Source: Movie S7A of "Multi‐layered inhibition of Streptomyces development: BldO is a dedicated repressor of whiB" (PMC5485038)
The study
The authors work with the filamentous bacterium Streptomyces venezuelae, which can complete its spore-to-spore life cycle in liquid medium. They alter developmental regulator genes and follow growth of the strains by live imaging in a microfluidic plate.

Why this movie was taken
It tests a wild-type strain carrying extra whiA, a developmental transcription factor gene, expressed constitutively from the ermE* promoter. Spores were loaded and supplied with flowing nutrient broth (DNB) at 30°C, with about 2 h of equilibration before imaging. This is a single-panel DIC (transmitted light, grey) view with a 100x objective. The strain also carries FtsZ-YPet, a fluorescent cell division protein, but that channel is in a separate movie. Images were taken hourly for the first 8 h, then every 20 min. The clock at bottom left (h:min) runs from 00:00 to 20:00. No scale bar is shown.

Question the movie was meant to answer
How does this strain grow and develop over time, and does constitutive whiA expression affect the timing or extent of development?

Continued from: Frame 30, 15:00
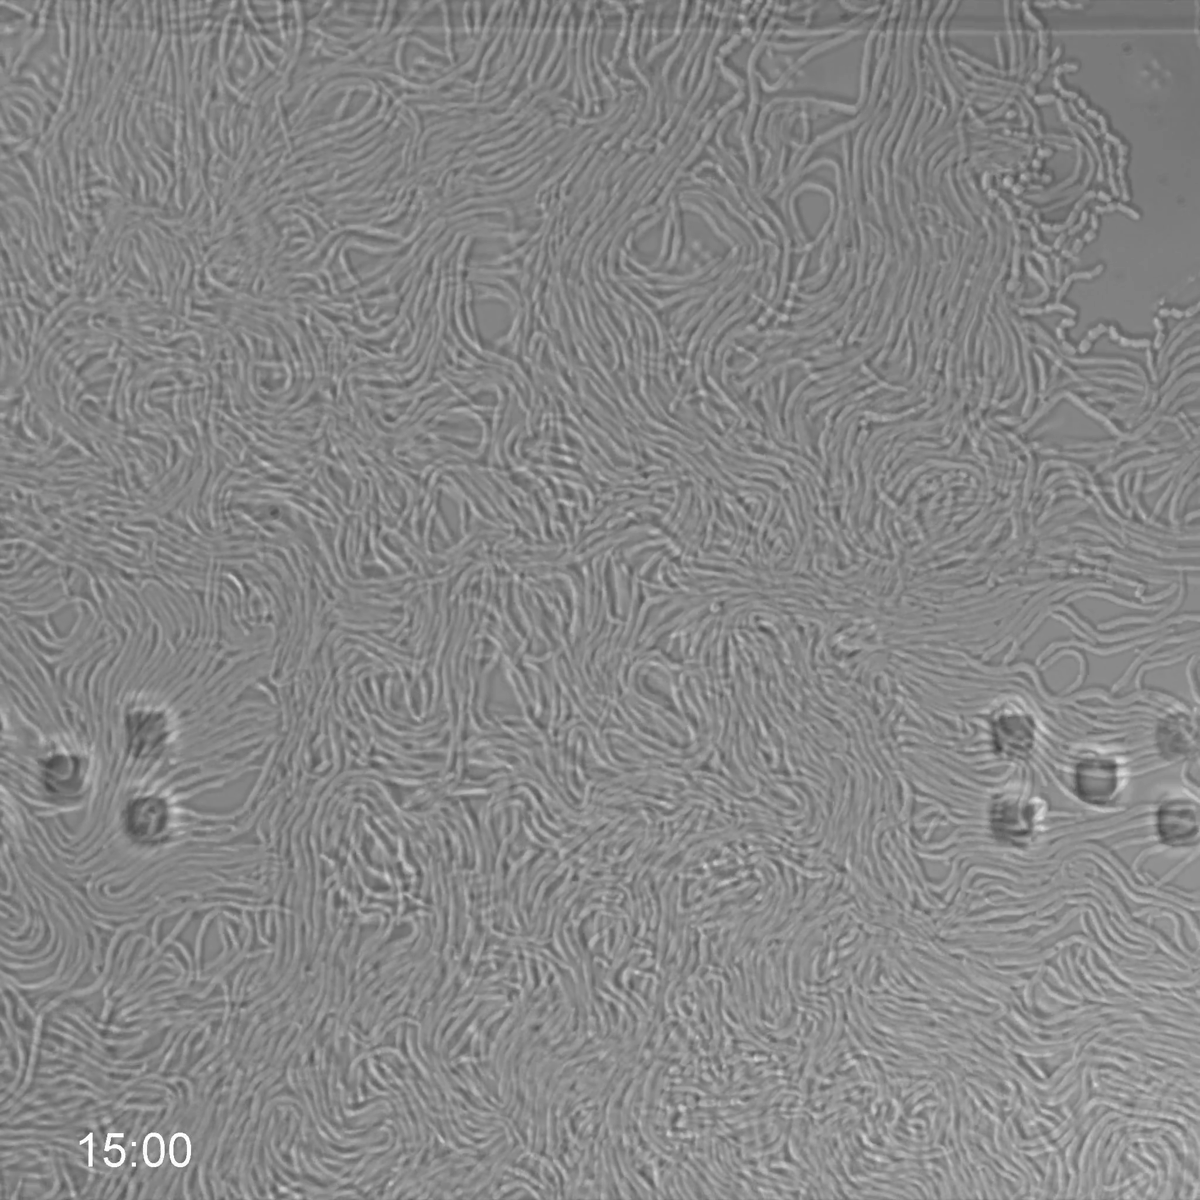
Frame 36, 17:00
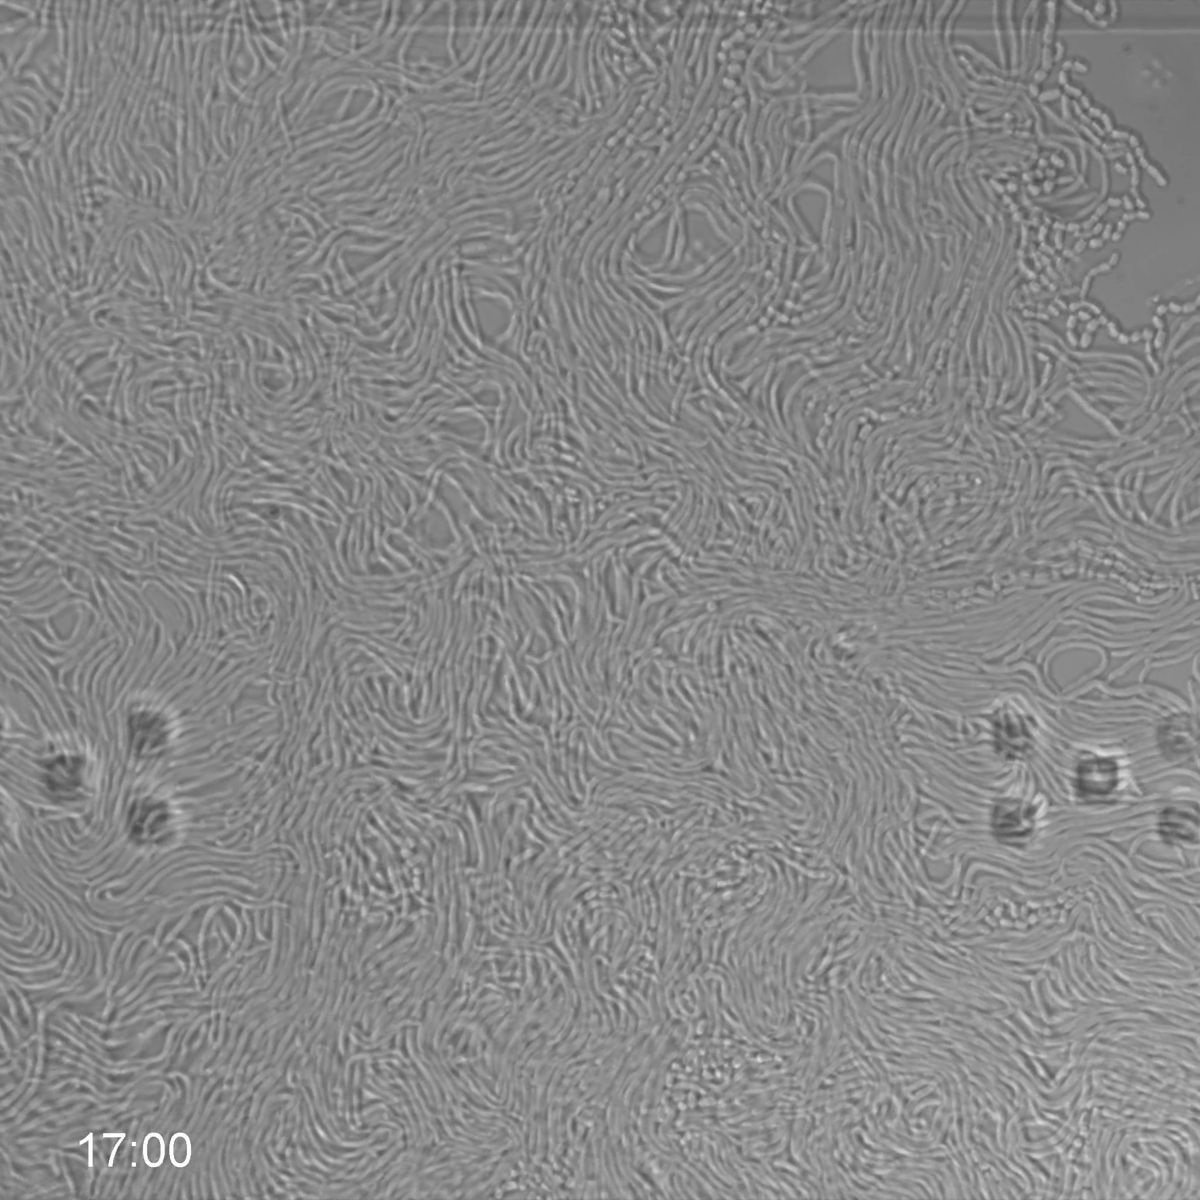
Sporulation is spreading through the mycelium, but hypha by hypha rather than as one wave. By 17:00 beaded files extend further along the upper gaps, and the files along the upper edge of the right pad, which began as a few beads at 15:00, have lengthened. A new beaded patch appears below the right pillars from about 15:40, where FtsZ-YPet ladders were already present by 15:00. Other patches lower down are harder to read because hyphae overlap. Along the empty corner, the first chains look more like rows of separate rounded spores, consistent with maturing walls and loosening junctions. Their front hardly grows, although a chain end swings outward.

Beaded hyphae often lie directly against smooth ones. Such neighbours should share medium, so nutrient supply alone probably does not set commitment; differences within each hypha, perhaps in WhiB activity or age, are plausible.

Elsewhere vegetative growth continues: smooth hyphae fill the space beside the left pillars by about 16:00 and narrow the remaining gaps, including those beside sporulating hyphae near the top. Growth has therefore not stopped everywhere around the spore chains. Most hyphae remain smooth, so constitutive whiA has not synchronised sporulation.

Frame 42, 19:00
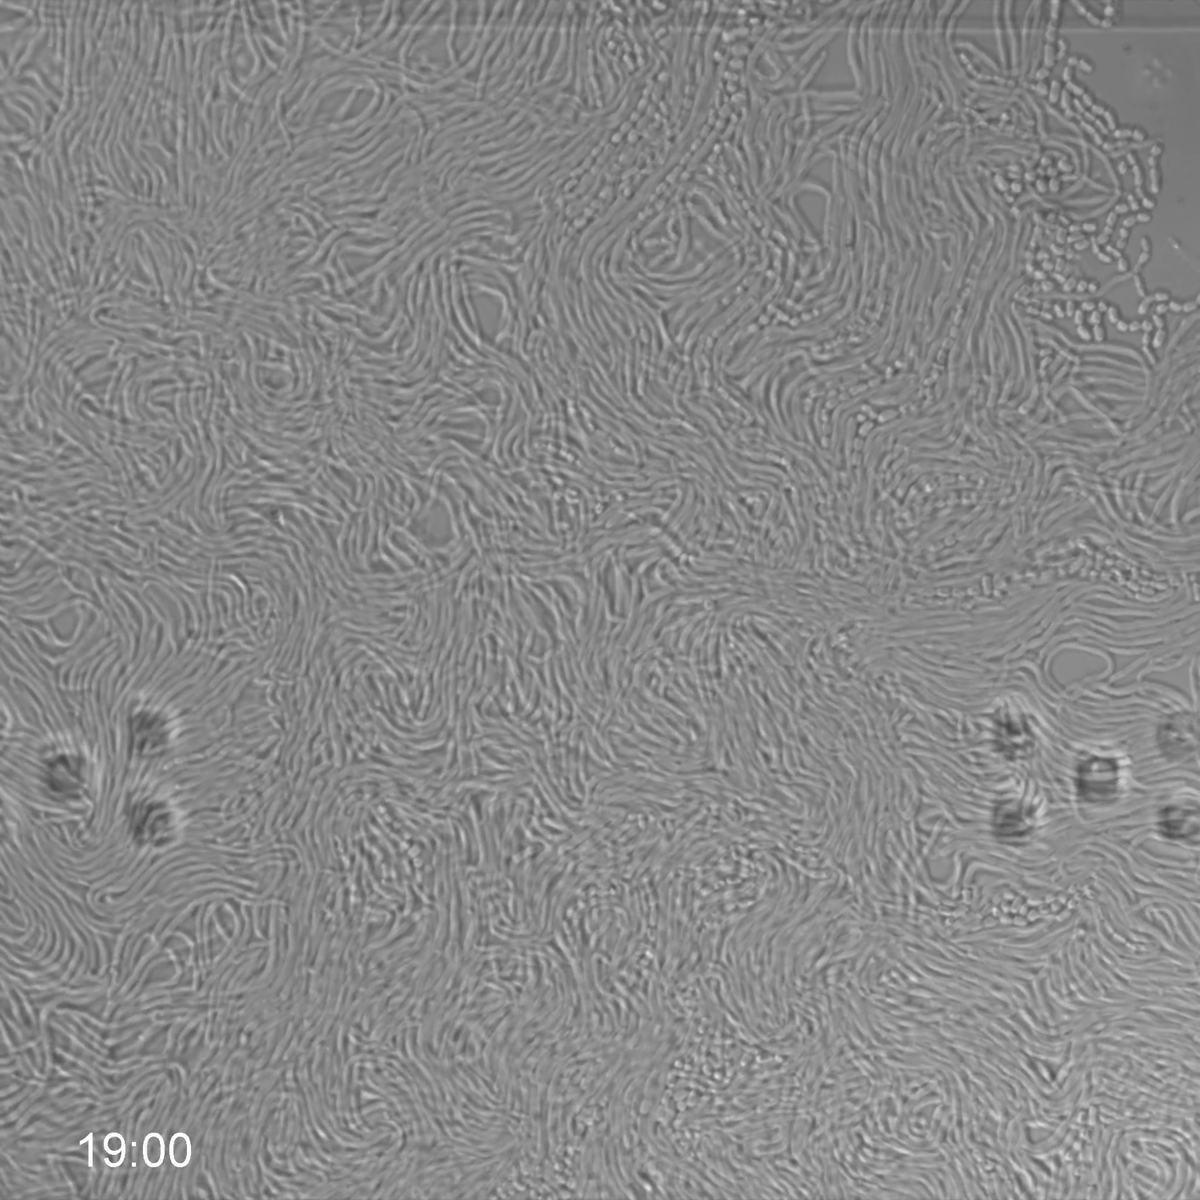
Growth has slowed to near standstill across much of the mycelium, while hyphae already committed to sporulation keep maturing. Around the left pillars the smooth hyphae keep almost the same curves from 17:00 to 19:00. Crowding could explain that in packed areas, but the loop over the right pad also stays open, so some hyphae have probably arrested.

Along the empty corner, the chains now resolve into short, oval cells with clear junctions, and some have shifted or folded. This fits completed septa and loosening links between spores, though few have visibly drifted free. Arrest is not complete here: a smooth hypha continuous with the undivided bundle behind lengthens between the spores from about 17:40, carrying a chain fragment outward at its end, and a second thread crosses the chains by 19:00. These are probably hyphae that never divided and are still growing.

Sporulation spreads modestly: the beaded files between the upper gaps lengthen and gain neighbours, and the patch below the right pillars extends sideways. Most hyphae remain smooth. The FtsZ-YPet channel shows a few new ladders in the bundle behind the spore front, but mainly scattered rings over the left pad, so those smooth hyphae are not simply awaiting constriction. Its overall signal has fallen since a peak near 14:20, probably as rings disassemble after septation, although bleaching may contribute.

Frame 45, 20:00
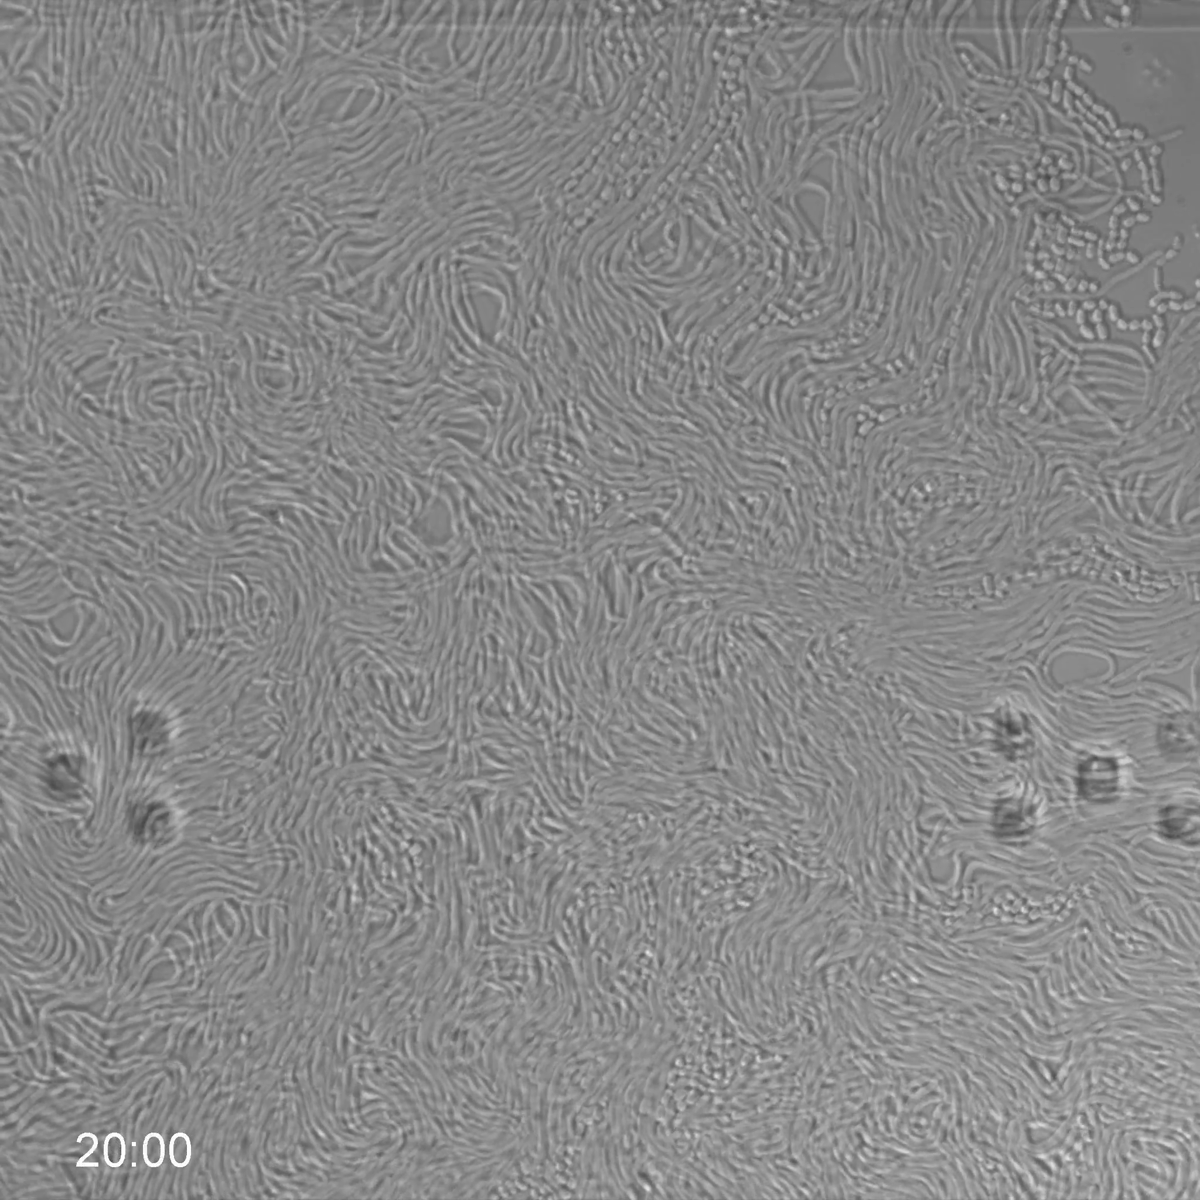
The mycelium ends the movie nearly static, a mosaic of sporulated and smooth hyphae. Beaded files along the right pad barely spread, a few more hyphae kink into beads beside the upper gaps, and the loop over the right pad stays open, consistent with arrest there.

The clearest continuing change is extension beside the mature chains. The smooth hypha between the spores lengthens into the empty corner at a roughly steady pace throughout this hour, and a two-spore fragment at its end shifts outward as if pushed. The thread higher along this front also keeps advancing. The lower one can be followed back to the undivided bundle and carries no FtsZ-YPet ladder, so it is more likely a hypha still growing vegetatively than a germinating spore; sliding is not excluded. Arrest along this front therefore belongs to the hyphae that divided, not to the whole border.

Overall, constitutive whiA allowed about 10 h of growth before the first FtsZ ladders and about 13 h before visible division, and sporulation stayed patchy. Ladders come about 9 h after germination in the separate wild-type movie, but within about 5 h of the start of imaging, and in most hyphae, when whiB is constitutive. WhiA alone therefore does not force early, synchronous development, which fits a need for WhiB; modest differences cannot be judged from single fields.

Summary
*Streptomyces* grows by extending hyphal tips and founding new ones as branches. Later, FtsZ-dependent septa divide hyphae into spores, and WhiA and WhiB are known to activate genes for that switch together. WhiA is present throughout the normal life cycle but binds its targets only when WhiB is present [PMC6428758].

Here, swollen spores and an early germling at 00:00 had all sprouted by 01:00-02:00 and gave branching mycelia by 06:00. Faster tips and multiplying branches merged them into one network by 08:00. By 09:20 hyphae ran in bundles and coiled into whorls, and by 13:00 they had filled most of the space, bending along neighbours and around the pillars.

The FtsZ-YPet channel of the same field shows single scattered rings until about 10:40, when the first ladders assembled in hyphae bordering the empty corner. That front stopped advancing at about 12:00, the first hypha divided into separate bodies by 13:20, and most of the border was beaded by 14:40. Beading followed ladders by roughly two to three hours there, beside the upper gaps and along the right pad. By 17:00 sporulation had appeared in separate files and patches, and by 19:00 chains had resolved into oval spores while growth was nearly still in many areas. At 20:00 most hyphae remained smooth, and thin threads were extending beside mature chains.

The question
With its sibling movies, this one largely answers the question: constitutive whiA neither bypassed vegetative growth nor made the whole mycelium sporulate by 20:00. Ladders began about 10 h after the first germ tubes (10:40-11:00). In the separate wild-type movie they began about 9 h after (13:00-14:00, with germ tubes at 04:00-05:00), and there and in the complemented mutant they were also patchy. Under constitutive whiB, by contrast, closely spaced rings filled most hyphae by about 05:00. This fits WhiB as the limiting partner: neither protein promotes sporulation without the other [PMC4850268], and constitutive whiB alone is reported to cause precocious hypersporulation [PMC6428758]. WhiA protein is not measured here, and each strain is one field, with the wild type imaged only hourly, so a modest change in timing or extent cannot be judged.

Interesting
1. Sporulating hyphae lie directly against smooth ones (17:00, 20:00), and ladders likewise fill single hyphae among neighbours with scattered rings. Commitment may be set within each hypha, perhaps by WhiB level or age. The patchiness is clear but its cause is uncertain. Tracing hyphal lineages with a whiB reporter would test this.

2. The clearest early chains border open space, but ladders also formed by about 12:00 in coiled, crowded patches inside the mycelium. Open borders may therefore mainly make chains easier to see in DIC, rather than favour sporulation. My confidence is moderate. Mapping FtsZ-YPet onsets across many fields while varying flow and medium would settle it.

3. Thin threads lengthen beside mature chains, steadily from about 17:40. The lower one can be followed back to an undivided bundle and carries no ladder, so it is probably a hypha still growing rather than a germinating spore, though sliding is not excluded. Faster imaging with DivIVA and membrane labels would show whether a growing tip is present and where each thread begins.

